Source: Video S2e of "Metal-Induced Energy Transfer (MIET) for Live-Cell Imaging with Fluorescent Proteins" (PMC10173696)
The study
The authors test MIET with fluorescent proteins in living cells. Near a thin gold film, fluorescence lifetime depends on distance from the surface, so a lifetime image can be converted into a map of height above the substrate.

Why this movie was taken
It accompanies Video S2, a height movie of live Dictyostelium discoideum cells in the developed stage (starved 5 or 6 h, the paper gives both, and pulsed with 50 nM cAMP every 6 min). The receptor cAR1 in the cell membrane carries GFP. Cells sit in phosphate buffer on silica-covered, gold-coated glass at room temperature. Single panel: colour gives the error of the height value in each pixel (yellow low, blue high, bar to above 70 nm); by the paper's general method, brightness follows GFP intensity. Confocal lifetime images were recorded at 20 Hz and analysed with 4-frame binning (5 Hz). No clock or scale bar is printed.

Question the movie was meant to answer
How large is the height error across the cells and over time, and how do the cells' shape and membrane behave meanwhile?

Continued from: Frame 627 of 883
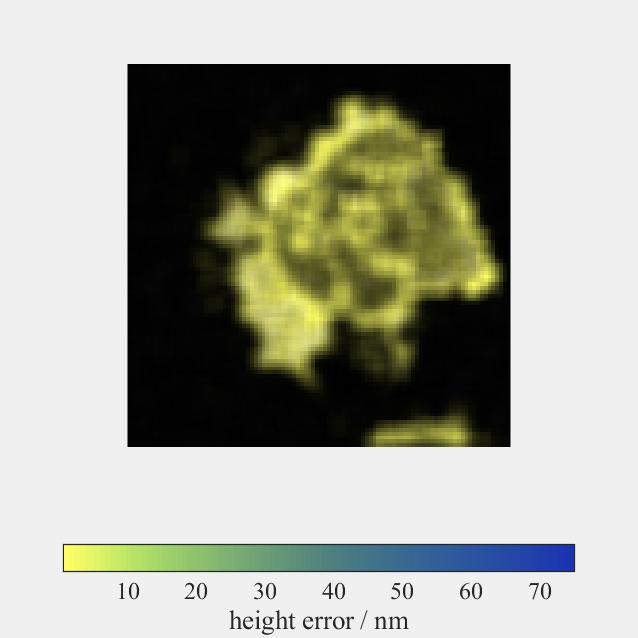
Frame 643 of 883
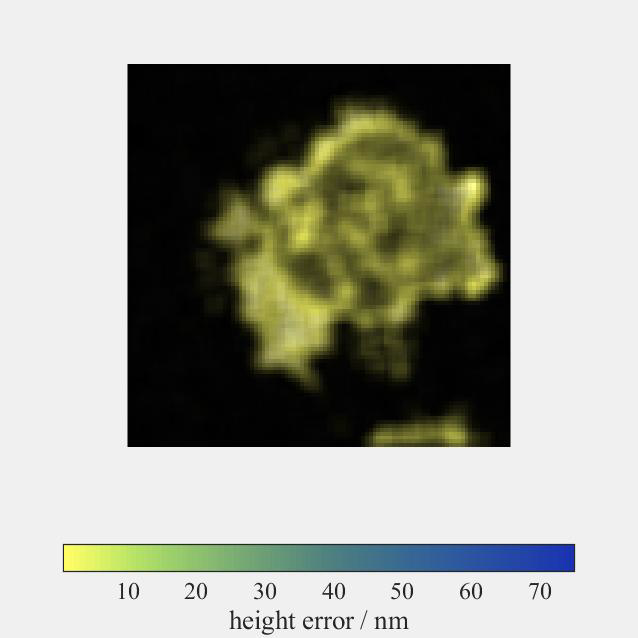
The cell starts another protrusion on its active flank, between the newest lobe and the third pseudopod's outer corner. Over about 3.2 s at the stated frame rate, the straight edge there swells into a low bump, then pushes out as a blunt lobe with a bright tip. The corner itself gains no ground and dims, so protrusion is again moving sideways along the flank rather than extending one pseudopod. A fresh burst of branched actin probably drives it; a bleb is possible, but the gradual swelling favours actin. The companion height movie reads about 26 nm at the tip and 23 nm behind it, so the tip is probably still raised slightly above the gold.

Beneath the cell, the hooked ridge breaks up and its dim pocket shrinks, so that pocket was not a lasting contact. The mid-footprint ring opens into irregular ridges, while the dim patch beside the crescent persists more steadily.

The first pseudopod's tip dims late and its outline rounds as its knob is lost, so it is probably withdrawing, but the crescent also dims, so focus drift may contribute. Error stays low, including in the paler patches of the crescent and behind the new lobe.

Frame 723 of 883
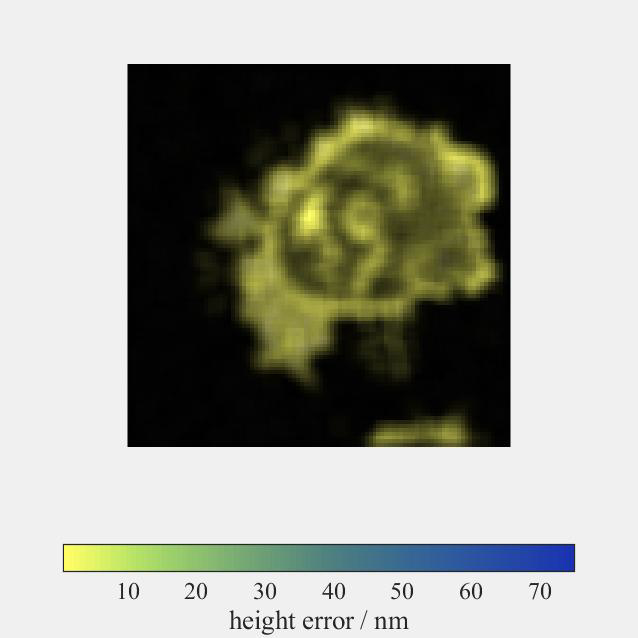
The cell turns its latest protrusion into a rounded lobe, then spreads it sideways along the flank. Over about 16 s at the stated frame rate, the lobe swells within the first few seconds and hooks toward the newest lobe beside the first pseudopod. The cleft between them then largely fills. Branched actin probably continues to drive this, since the lobe broadens steadily; the third pseudopod's corner gains no ground.

Under the cell, dim footprint expands from beside the crescent toward the finger's base, as if close contacts were merging, but ridges later divide it. A mid-footprint ridge curls into a loop with a tail reaching the basal rim, while the patch at the crescent's upper end condenses and then elongates. Raised folds or vesicles could explain both. The finger's base straightens and its remnant stays dim without disappearing, so withdrawal there is incomplete.

The crescent dims again within a fixed outline, consistent with slow focus drift. Error stays low, including in the spreading lobe.

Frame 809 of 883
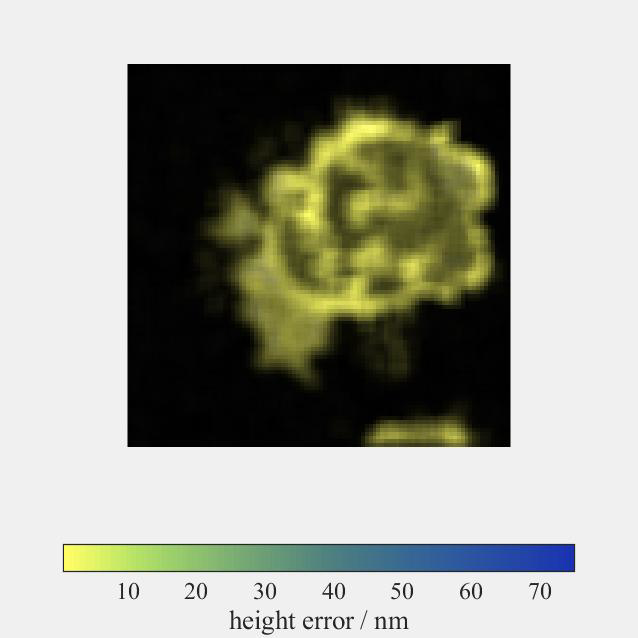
The cell has paused its sideways spreading and is mainly reworking its underside. Over about 17 s at the stated frame rate, the latest lobe holds its outline and the third pseudopod's sharp corner rounds off, but neither advances, as expected if actin pushing eases and cortical tension smooths the edge. At the first pseudopod, the bright rim shifts slightly inward, leaving a faint fringe. Partial withdrawal is possible, though the focus drift suggested by the dimming crescent could also contribute.

In the footprint, the curled loop and its tail break up early. Spots there later line up into a short ridge crossing the centre, while more ridges subdivide the dim zone near the finger's base. The patch at the crescent's upper end stays compact, then stretches toward the neighbouring rounded bulge and dims. A shifting fold of raised membrane fits this better than one stable vesicle, but several vesicles remain possible.

Error stays low, including inside the latest lobe. The companion height movie puts that interior at about 21–24 nm and its tip near 29 nm, so the lobe has probably settled behind a raised edge.

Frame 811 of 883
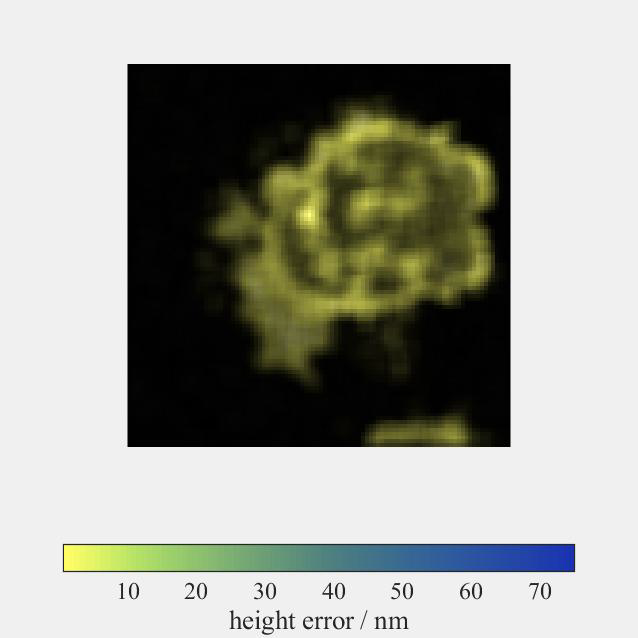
The cell holds its shape while membrane or a vesicle becomes concentrated in one spot at the crescent's upper end. Within about 0.4 s at the stated frame rate, the stretched patch there gives way to a compact bright point. A vesicle coming into focus or the tip of a raised fold could explain it.

Nearly everything else dims together by about a quarter, including the neighbouring cell at the edge of the field, so this is not a change in one cell's adhesion. Unlike at the earlier jumps, the crescent dims in step with the footprint instead of brightening against it, and the pattern of ridges hardly changes. Brightness scaled to each frame's brightest pixel, now the new spot, explains this better than refocusing.

The central ridge looks more like two patches and the pocket near the finger's base rounder, but at lower contrast real remodelling is hard to judge. The latest lobe's interior loses its paler tint as it dims, so that tint follows brightness. Error stays low overall.

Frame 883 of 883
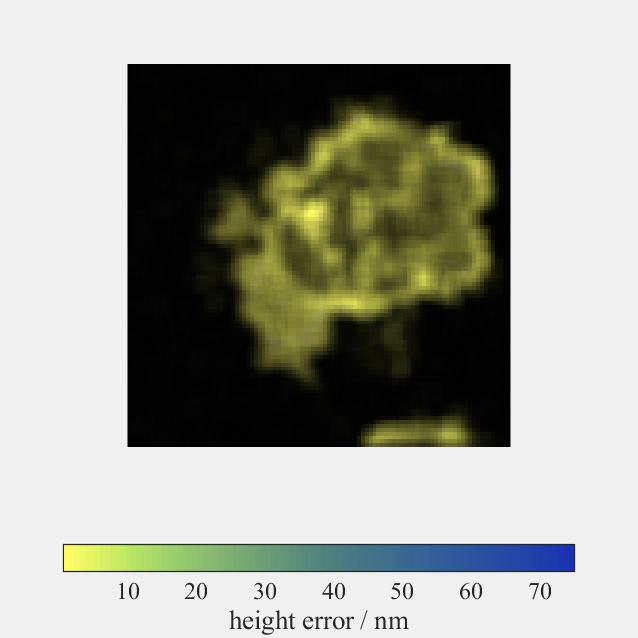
The cell ends the movie anchored, with its lobes and outer edge almost still while it keeps remodelling its underside. Over about 14 s at the stated frame rate, the bright point at the crescent's upper end spreads into the rounded bulge, then stretches into a thick ridge alongside the dim zone beside the crescent. It shortens to a patch within about 2.4 s and stays changeable. A fold of raised membrane fits this better than one vesicle, though several vesicles could look similar. The dim zone it borders becomes a clearer oval that lasts, suggesting a steadier close contact.

The central patches briefly join, then break into a short ridge running across their original direction. The pocket near the finger's base loses definition, so it was another temporary feature.

The rest of the cell brightens as the point spreads, supporting brightness scaling in the previous frame. About 2 s before the end the crescent dims, then abruptly gains about 60%, and so does the finger's remnant, while the footprint's brightness holds and its apparent height in the companion movie drops from about 29 to 26 nm. This is a fourth jump of the earlier kind, so focus is the likeliest cause and the crescent is still in place.

Error stays at the bottom of the scale throughout this reshaping, in the crescent and latest lobe as elsewhere.

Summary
*Dictyostelium* cells move by pushing membrane out with actin, gripping the substrate, and pulling trailing membrane in with myosin II. cAR1-GFP marks the membrane, not these forces. Assuming 5 Hz throughout, the movie lasts about 177 s.

By 25 s the cell extends a first pseudopod and a finger, and by 40 s the space between them fills. Both lobes then stall. At about 75 s a thin spike emerges from the flank and by 85 s has become a third pseudopod, which fans out by 102 s. The finger's tip meanwhile empties, and a new edge forms behind it. From about 120 s new lobes broaden the flank until it settles, at roughly 145–160 s.

The crescent, anchored rear or overlapping neighbour, stays in place, so the cell reshapes without clearly travelling. The companion height movie supports the dim footprint as close contact: dim patches read about 23–25 nm, bright ridges about 27–30 nm, and growing tips up to about 30–34 nm. The crescent is no higher than the footprint for most of the movie, so it is probably flat membrane near the gold. Abrupt signal shifts near 49, 88, 125 and 174 s probably reflect focus returning to the substrate, or recording restarts.

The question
Answered for random error. Height error stays at the bottom of the scale, about 2 nm or less, wherever membrane is bright enough to read, from frame 1 to frame 883. The vegetative cell's error movie, on the same scale, shows visibly larger errors, typically about 5 nm. Rapid protrusion (frames 379–423) and the jumps (247, 443, 627 and 873) do not raise it. The pale patches in the crescent and lobes are not on the error scale; they follow brightness and fade over the movie, so they are not larger errors. Dim strands and the finger remnant are too dark to judge.

Low random error does not exclude bias. The footprint's apparent height falls 2–4 nm at the jumps while the crescent barely changes, so focus can shift heights by more than the stated error. Height changes of 2–3 nm, such as the finger's slight rise before frame 245, therefore cannot be read as peeling.

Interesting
1. Protrusion moves sideways around the flank while the crescent stays fixed (frames 423–723). An anchored rear, or weak directional cues, could convert protrusion into spreading. The pattern is clear; the cause is uncertain. Image an F-actin reporter with myosin II, apply a cAMP gradient, and use a second membrane label to decide whether the crescent belongs to this cell.

2. A spike becomes a broad pseudopod within about 9 s (379–423), and its tip sits several nanometres above the membrane settling behind it. Bundled filaments, which in other *Dictyostelium* work depend on VASP (PMC8352590), may give way to branched actin, or pressure may help inflate the tip. I am confident in the shape sequence but not the mechanism. Compare VASP, formin and Arp2/3 reporters, and block Arp2/3 with CK-666.

3. The finger leaves a faint remnant as the edge re-forms behind it (513–883). At the later jumps the remnant brightens in step with the crescent, nearly twofold at frame 627, while the footprint hardly changes. Both may be thin sheets held on the substrate, so the crescent could be an older remnant of the same kind or a flat part of another cell. I am moderately sure of partial withdrawal, since focus also affects brightness. Refocused z-stacks and photobleaching would test continuity with the cell; adhesion mutants lacking SibA or talin should change how long a remnant lasts.

